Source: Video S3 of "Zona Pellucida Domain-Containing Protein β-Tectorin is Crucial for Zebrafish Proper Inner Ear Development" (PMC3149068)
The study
The authors clone zebrafish β-tectorin, a gene for a zona pellucida domain protein, map where it is expressed, and knock it down with antisense morpholinos (MOs) injected at the 1-2-cell stage. They then examine the ear and otoliths and test the larvae's responses to vibration and to touch.

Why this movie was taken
It is the control for the touch test, to be compared with movies of larvae injected with β-tectorin MO. It shows a control MO-injected larva at 5 days post-fertilization, with normal otoliths. The larva is touched on the head with a glass tube; the caption says at least 5 times per test, but it is unsure how many touches this short clip includes. Single-panel bright-field video, taken on an inverted microscope (Olympus IX70) with a Sony digital video camera. There is no fluorescent marker; colours are only those of transmitted light. The file has 28 frames. No clock, labels or scale bar are visible in the first and last frames, and the frame interval is not stated.

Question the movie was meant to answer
How, if at all, does a control larva respond when its head is touched, and what is its posture and path if it moves?

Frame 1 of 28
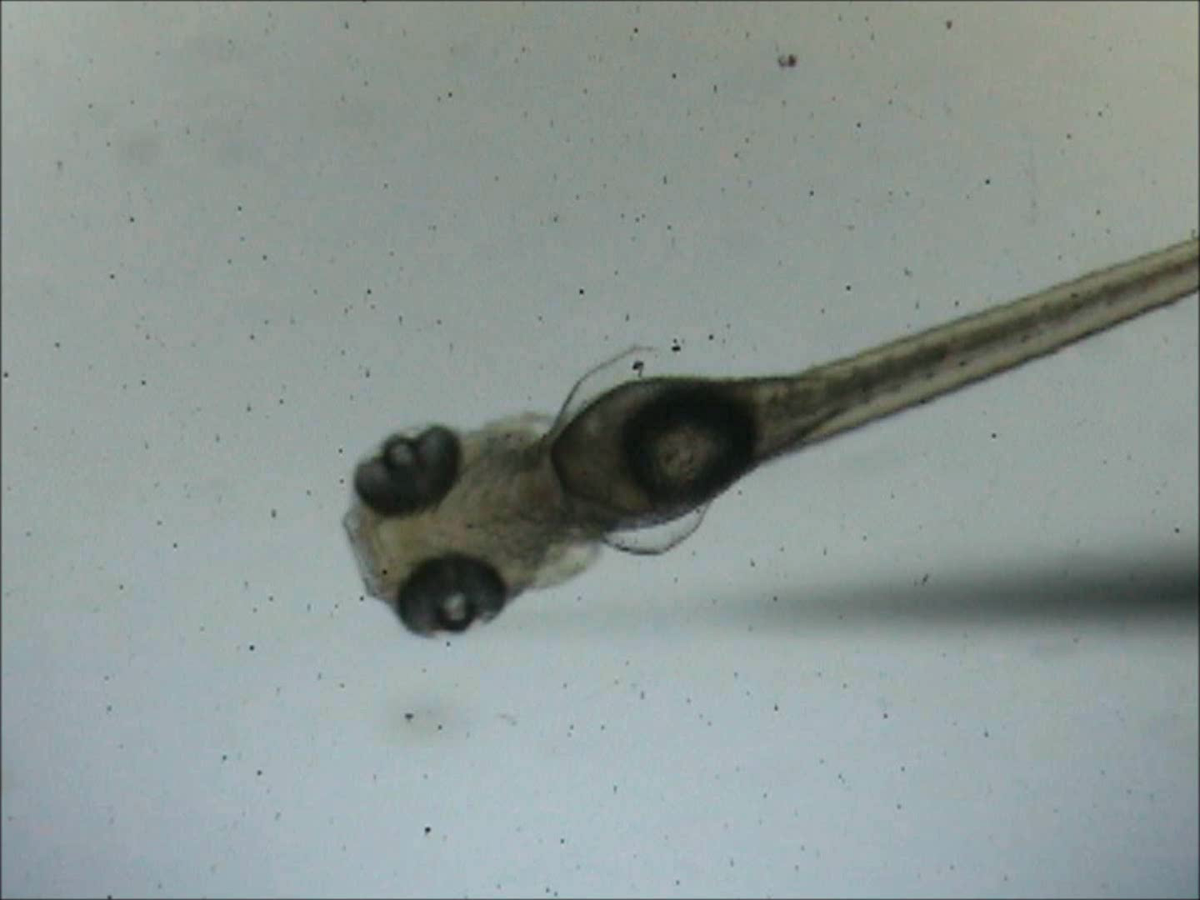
The larva is resting, with its touch-escape circuit ready but not visibly engaged: the trunk is straight, and both eyes and both spread pectoral fins flank the midline. This near-symmetrical view means it is not rolled onto its side. The dark-rimmed, bright-centred body in the trunk is probably the inflated swim bladder, whose gas refracts light strongly and helps hold the fish up in the water.

In zebrafish of this age, trigeminal sensory endings in the head skin detect touch and excite hindbrain reticulospinal neurons, including the Mauthner cells [PMC6449028]. These drive trunk muscle on the opposite side, bending the body away before alternating contractions propel swimming. Head touch can therefore trigger escape without hearing, while the otolith organs, chiefly the utricle, report tilt and linear acceleration so that the fish stays upright and on course. The test thus asks two things of this control: whether touch-to-muscle signalling works, and whether balance holds during movement. The ears themselves cannot be judged at this magnification.

The dark shaft of the glass tube lies beside the trunk, but its thin, faint end runs forward to the nearer eye, so the tip is already at or over the head. It is out of the focal plane, so contact cannot be established, and water it displaces could also stimulate the lateral line.

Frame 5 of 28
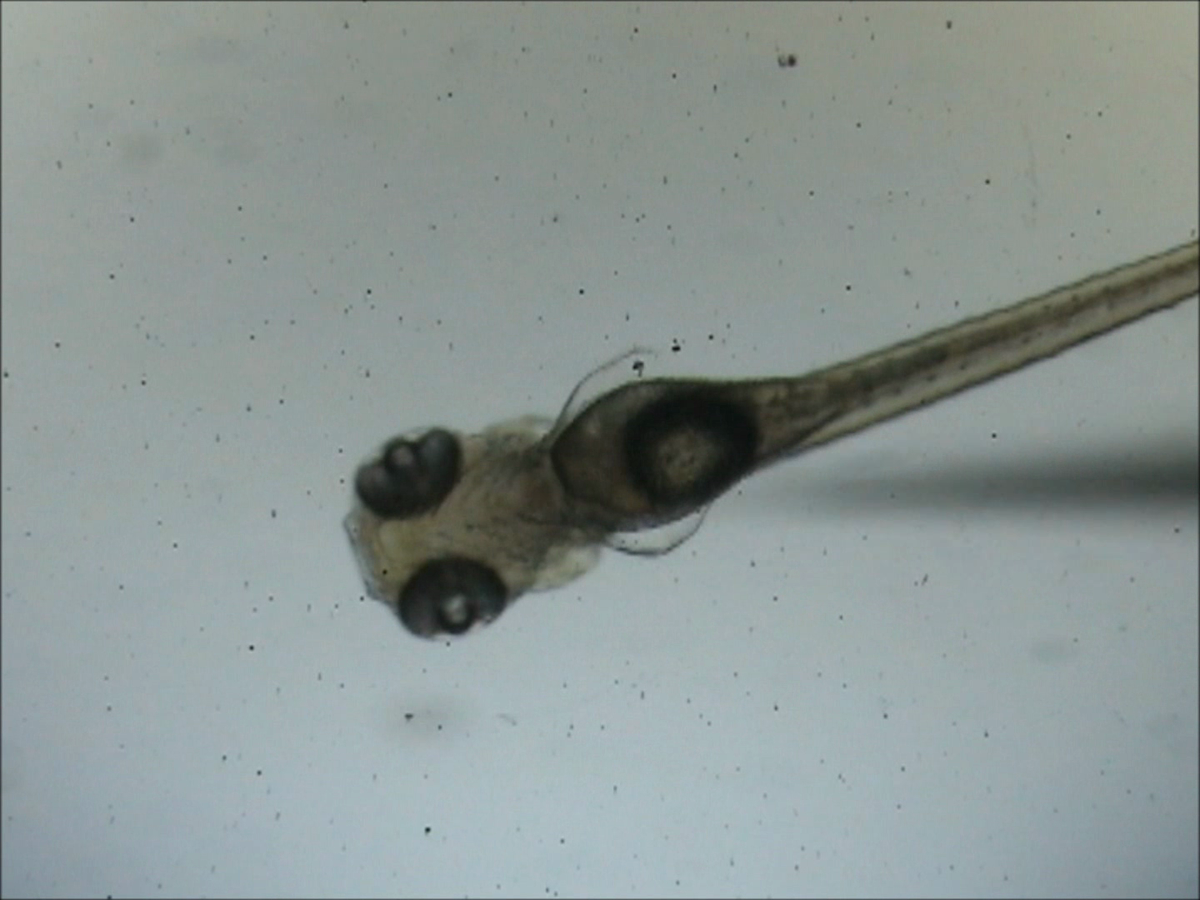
The larva stays at rest while the tube sweeps past its head, so whatever reaches its senses has not triggered an escape. The dark shaft shifts steadily toward the trunk behind the nearer pectoral fin, but this is not the tip: the thin end projects forward along the same line, which moves from the nearer eye to about the midline of the head. Over the larva's own tissue that faint end cannot be made out. Apart from a tiny drift of the whole body, the head, eyes, fins and visible trunk hold their positions, without a bend. The tail tip is out of view.

The tube is strongly blurred, so it is probably hovering outside the larva's plane, and touch neurons have probably not been pressed. The moving tube must stir some water and may cast a moving shadow, so lateral line hair cells and the eyes could be receiving weak input. In other work, Mauthner cells have a high firing threshold and respond best to strong, abrupt input, which would fit this silence. This stillness is probably a baseline before a clear head touch rather than a failed response.

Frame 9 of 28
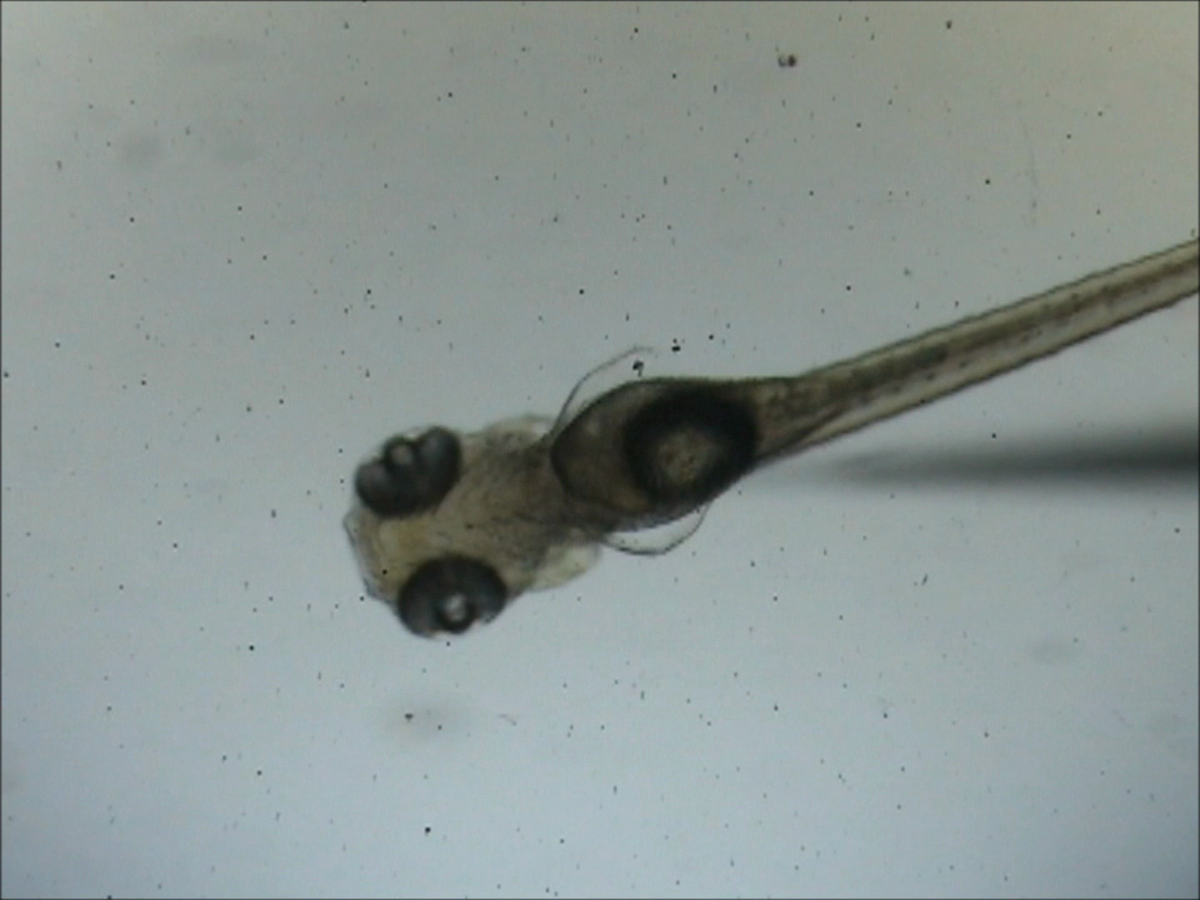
The larva remains at rest and upright, with no sign that its escape circuit has fired, although the tube is now coming closer to its plane. The shaft edges toward the trunk just behind the swim bladder and grows sharper, so it is probably being lowered; its line runs forward over the far half of the head, where the thin tip is probably hidden against the larva. The visible trunk stays straight, both eyes keep their places on either side of the midline, and the pectoral fins stay spread. In other work, larvae hold these fins against the body during fast swimming [PMC3281131], so the open fins also fit an idle motor system.

The shaft is still blurred and the trunk skin beside it is not deformed, so trunk contact is unlikely. Contact at the tip would instead reach trigeminal endings of the head, but it cannot be seen and, if it occurred, was too light to trigger a visible response. Larvae of this age normally swim in short bouts separated by pauses, and this stillness is probably such a pause. It does not yet test balance during movement.

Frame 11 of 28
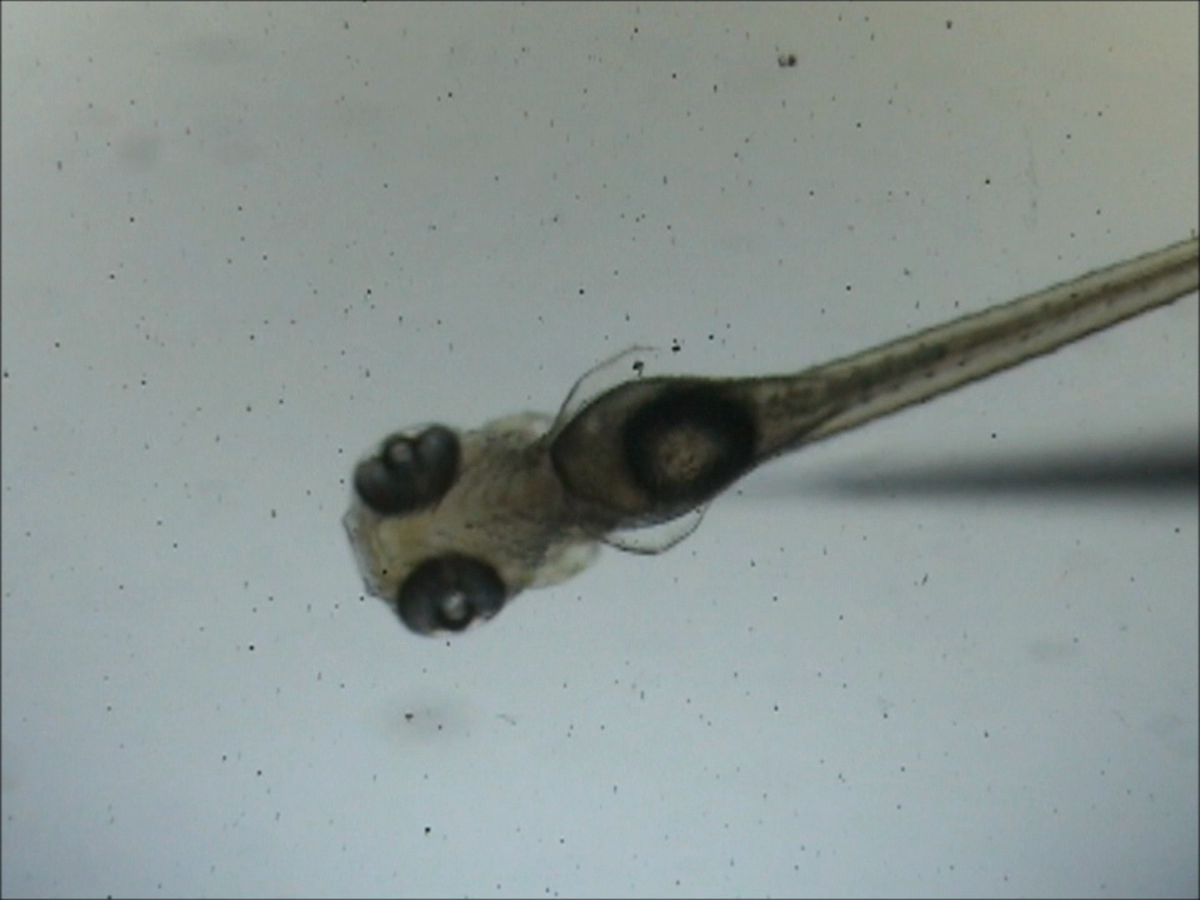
The larva is still resting upright, and its escape circuit shows no sign of firing even though the tube is near its sharpest so far. The shaft first stays close to the trunk, then shifts away from the flank; the hidden thin end must swing with it, from over the far eye back toward the midline of the head. Through this reversal the trunk stays straight, the pectoral fins stay spread, and the body drifts as a whole by only about 2% of the spacing between the eyes.

The tip cannot be seen against the head, so a light contact is possible, but any input so far appears to stay below the threshold for escape. A freshly triggered escape is unlikely to have been missed between frames: in other work the first bend takes only milliseconds, but the swim that follows would usually leave the larva displaced or turned, and it is neither. A head touch that drives behaviour has still not visibly begun.

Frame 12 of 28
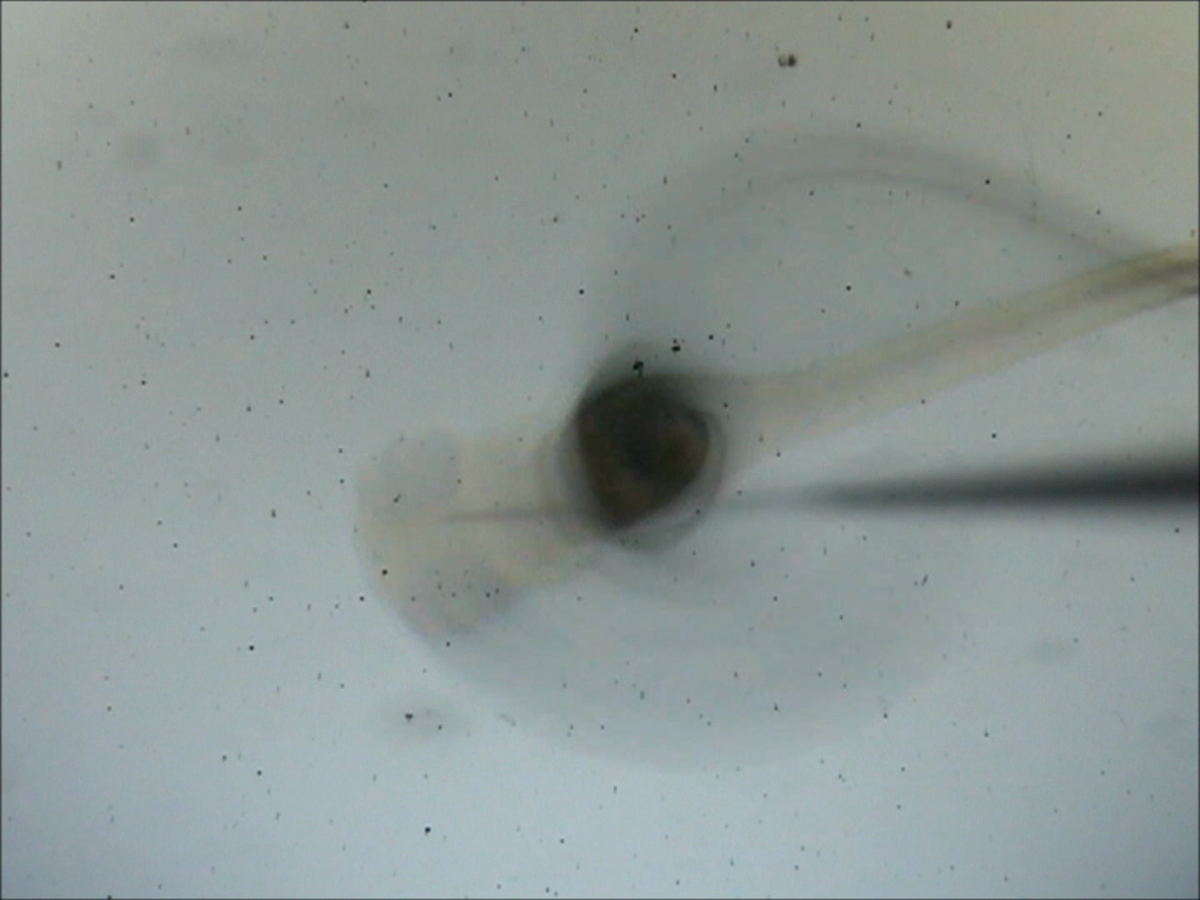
The larva has fired its motor system and is turning violently: one frame records both its resting outline, now a pale ghost with about a sixth of its former contrast, and the sweep of its movement. The head traces a wide arc of roughly 115 degrees toward the side on which the tube's shaft lay, while the trunk behind the swim bladder bows out on the opposite side and rejoins the resting line near the tail. The body is thus caught in a deep curve, hollow toward the side of the turn, and the dark swim bladder region barely shifts, so it is probably pivoting near its centre of mass before travelling forward. This fits an escape C-bend, in which reticulospinal neurons strongly contract trunk muscle on one side; whether a Mauthner cell led it cannot be seen.

The faint streak across the head ghost, in line with the tube, is the tube's thin end, uncovered as the head left. The shaft has hardly advanced since the last frame, so the tube was not suddenly thrust forward from the trunk; its tip lies between the ghost eyes, close to the midline. Head touch is therefore the best explanation, by a tip already over the head that was probably lowered onto it, though the contact itself is hidden and pushed water could contribute. Posture cannot yet be judged.

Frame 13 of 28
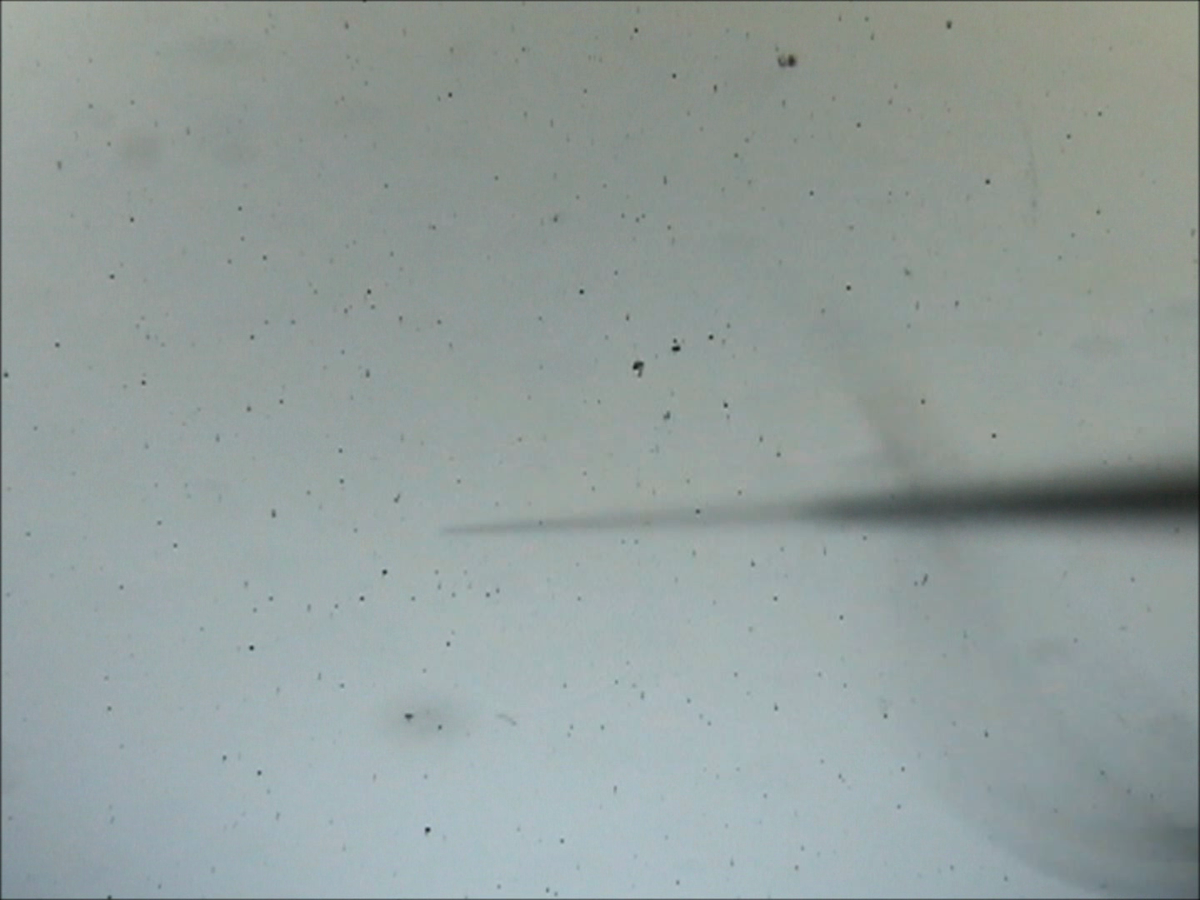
The larva has turned its escape start into propulsion and swum almost out of view within one frame interval. Only faint curved smears remain, crossing the tube's shaft and leading behind the larva's original heading on the side to which its head swung. The large turn has therefore probably largely reversed its course, as touch- and sound-evoked C-bends often do in other work, with alternating trunk contractions probably now driving it; the smears are too faint to resolve individual tail beats.

The whole thin end of the tube is now exposed, with its tip where the resting head was, between the former eye positions. The shaft has moved little, so the tip was already over the head when the escape began rather than being driven there afterwards. This makes trigeminal touch input the best explanation, although contact was hidden and pushed water could contribute. A near-midline touch would also give little left-right cue, so the side of the turn cannot be read as toward or away from the stimulus.

Mechanosensory-to-muscle signalling evidently works in this control. Balance remains untested because the blur hides body roll and most of the path.

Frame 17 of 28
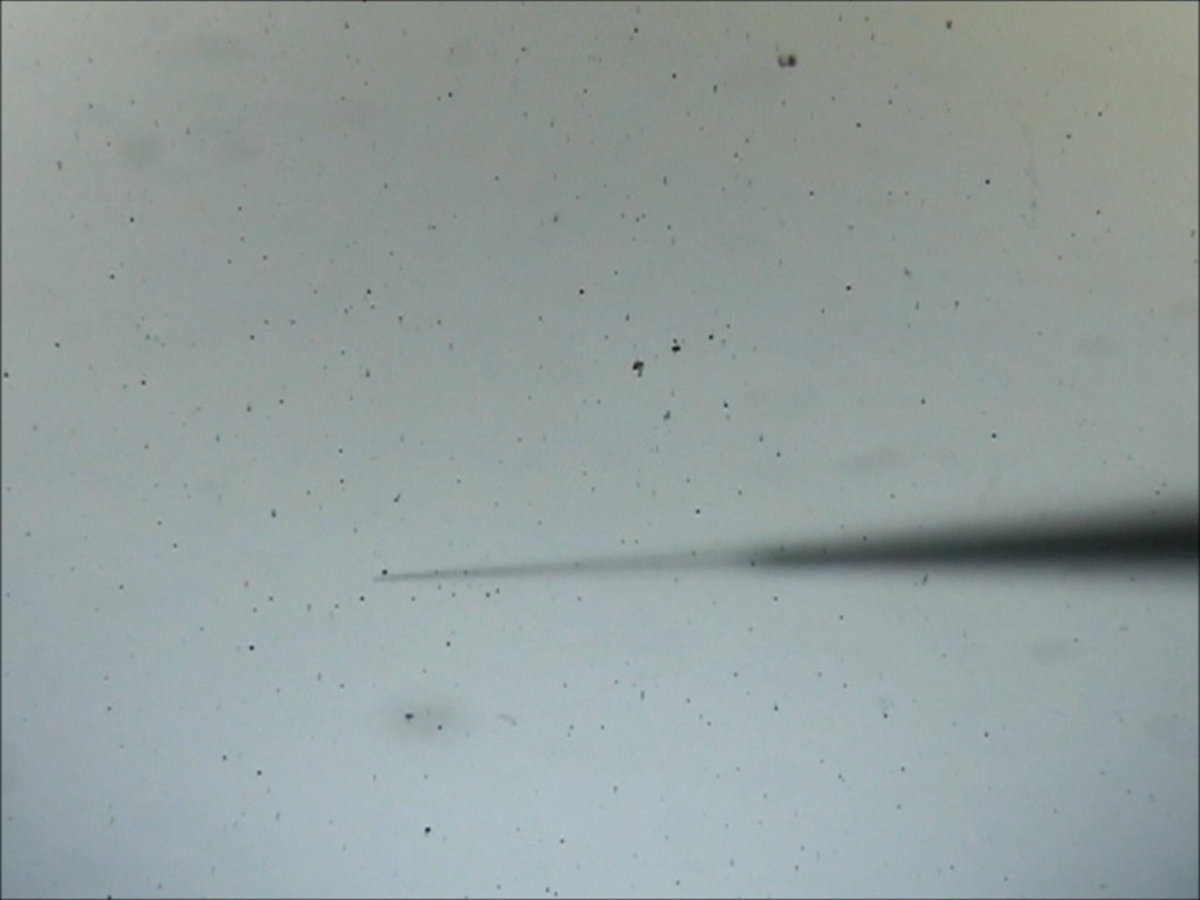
The larva has completed its exit: it is gone from view by the next frame and does not return during this interval. The escape swim therefore carried it at least beyond the field and, so far, has not looped back to the touch site. In other work, a larval escape usually continues as a burst of alternating tail beats and then a glide, so this one has probably put several body lengths between itself and the tube, but neither its distance nor its stopping point can be seen.

The empty field gives only weak evidence about balance. In other work, fish with impaired vestibular input often circle or spiral when startled. The lack of a return fits a directed escape, but this larva could be circling or rolling out of sight, or have stopped just beyond the edge. The tube now only drifts slowly where the head had been, so no second touch is being tested.

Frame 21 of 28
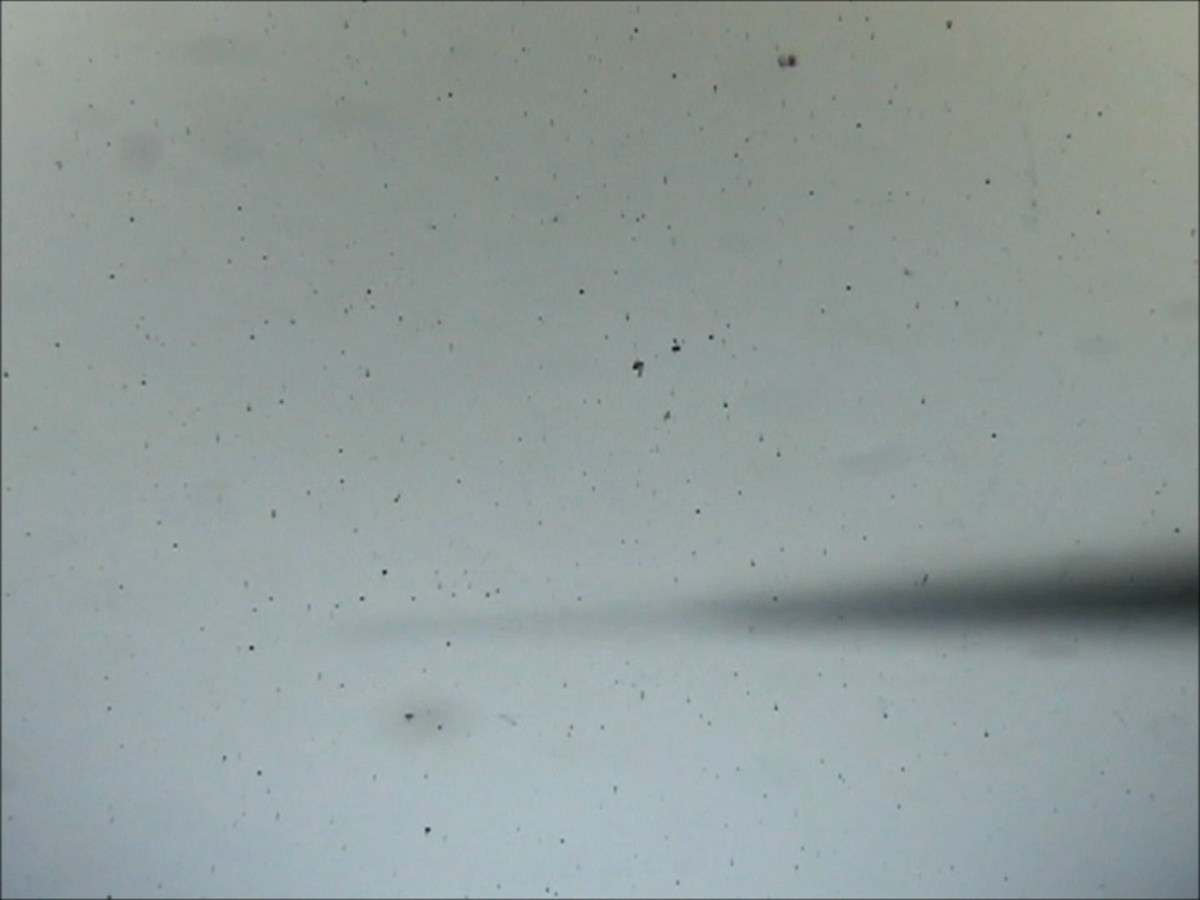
The larva stays out of view throughout this interval, so its escape has not brought it back to the touch site. A tight circling path confined to this field is therefore increasingly unlikely, but a wider loop, rolling or a stop just beyond the edge would look the same from here. In other work, larval escapes are brief and end in a glide and a pause once hindbrain and spinal swimming drive fades, so this larva has probably already stopped, though the unstated frame interval prevents timing that.

The tube drifts sideways and its tip, fairly sharp at first, blurs markedly by the end, so it is probably being lifted away from the focal plane. That earlier sharpness modestly supports the head-contact reading, since the tip had been lowered from its blurred position before the escape. With no larva near it, this movement tests no further touch response.

